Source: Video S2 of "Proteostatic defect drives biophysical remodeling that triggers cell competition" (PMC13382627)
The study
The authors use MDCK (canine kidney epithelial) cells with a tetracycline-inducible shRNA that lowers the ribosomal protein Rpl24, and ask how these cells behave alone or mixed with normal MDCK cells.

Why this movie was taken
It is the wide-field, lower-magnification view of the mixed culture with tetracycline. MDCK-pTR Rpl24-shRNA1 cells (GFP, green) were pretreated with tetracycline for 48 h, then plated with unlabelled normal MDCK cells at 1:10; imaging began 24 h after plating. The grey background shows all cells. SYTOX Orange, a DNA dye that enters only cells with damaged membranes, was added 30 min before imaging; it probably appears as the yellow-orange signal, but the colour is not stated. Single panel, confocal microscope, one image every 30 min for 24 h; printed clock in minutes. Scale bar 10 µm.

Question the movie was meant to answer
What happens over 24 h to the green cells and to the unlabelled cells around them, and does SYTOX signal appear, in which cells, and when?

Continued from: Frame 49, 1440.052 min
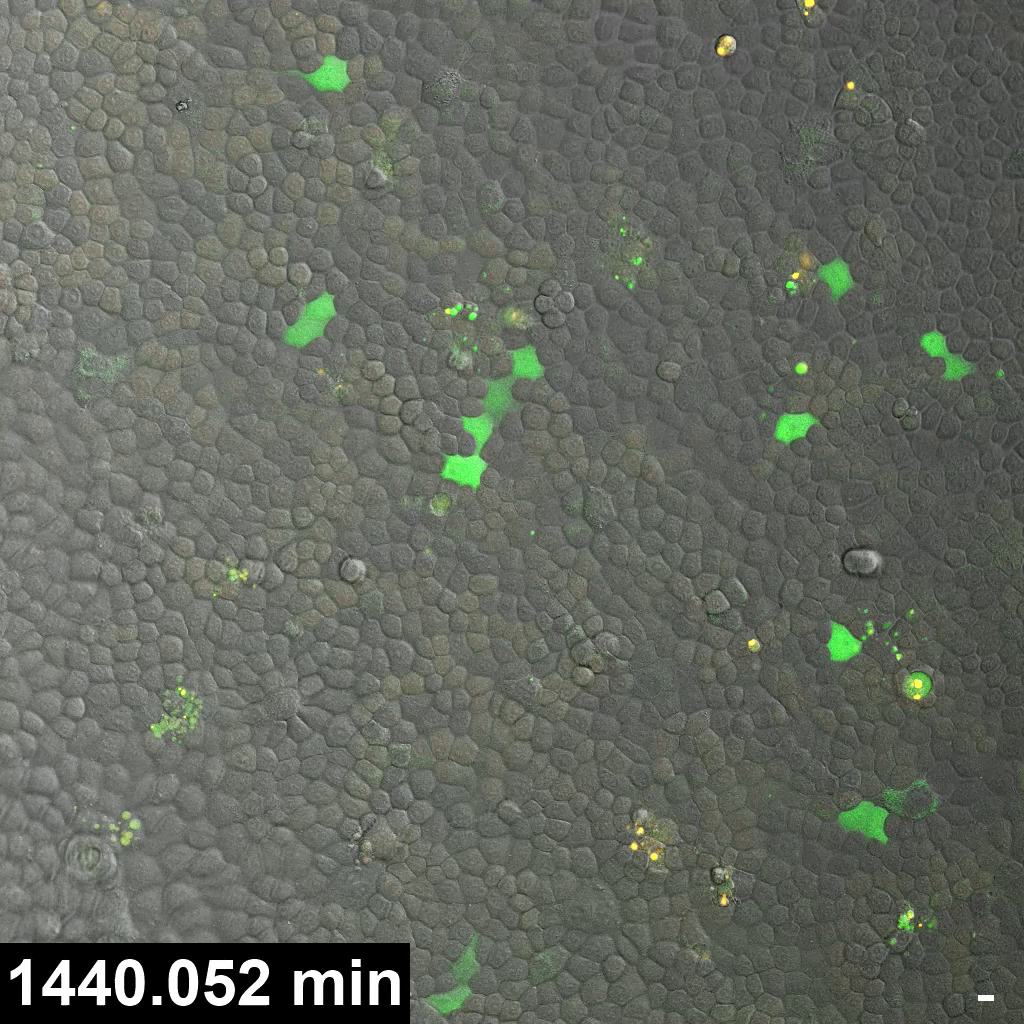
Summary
Normal MDCK cells and a minority of Rpl24-depleted GFP cells share one epithelial sheet, held by junctions that let neighbours press on and extrude each other. Rpl24 loss probably limits protein synthesis. Over 24 h the unlabelled majority divides, closes its gaps and becomes densely packed, while about half of the roughly 25 starting GFP cells die. About ten deaths fall between 60 and 330 min, then two more at about 600 and 1260 min.

Dying GFP cells contract within about 30 min and usually break into GFP beads. SYTOX follows, from about half an hour to several hours later, and some corpses lose GFP abruptly, as at 450 and 480 min. This order fits apoptosis followed by secondary rupture. Several corpses shift over an unmoved sheet, one by about 85 µm within an hour, which suggests extrusion.

Surviving GFP cells stay spread, including a chain of four, and two probably divided around 450 min. Their outlines are dented by rounded or dividing normal neighbours, but these dents can reverse. A few cells without visible GFP also die in place, two by 600 min and others by 1140, 1200 and 1380.

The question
Partly answered. GFP cells selectively contract and fragment, while unlabelled cells form an increasingly packed, continuous sheet. SYTOX is already present in a few bodies at 0 min and those early signals fade by about 510. It appears in several contracted GFP cells by 330 min, becomes clearer by 570, and persists in some corpses to 1440. I saw no spread GFP cell take it up before contracting. At least five GFP-negative cells also become SYTOX-positive, a small number against roughly a thousand unlabelled cells, compared with about 12 of 25 GFP cells. In a companion movie of the paper, a similar mixed sheet whose condition is not stated here, the area covered by GFP cells rises by about a third instead of falling by about 40%, so imaging a GFP mosaic does not by itself cause this loss. Without a pure Rpl24-depleted culture, the movie still cannot show that normal neighbours cause the deaths.

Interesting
First, deaths cluster in the first 5.5 h of imaging. Competition may peak then, or the most depleted cells may die first; light or dye stress is also possible. MDCK subclones can also compete spontaneously, dying when mixed but not alone (PMC4511643), so clone identity matters. The clustering is fairly certain, its cause is not. Test GFP cells carrying control shRNA, vary light dose, and begin imaging at different times after plating.

Second, touching GFP cells often have opposite fates, and two probably divided. Uneven knockdown or stress tolerance could explain this. I am confident of the mixed fates, less so of the reason. Combine tracking with single-cell Rpl24 staining, a translation assay and a live caspase reporter.

Third, a faint, granular GFP patch beside the divided pair is present from the start and grows gradually more distinct, ending as a flat, speckled outline; a similar patch lies elsewhere in the sheet at the end. These could be neighbours that have engulfed GFP debris, weakly expressing cells, or autofluorescence, and some GFP-poor cells that die are granular too. My confidence is low. Membrane-labelled normal cells, lysosome staining and z-stacks would distinguish these.

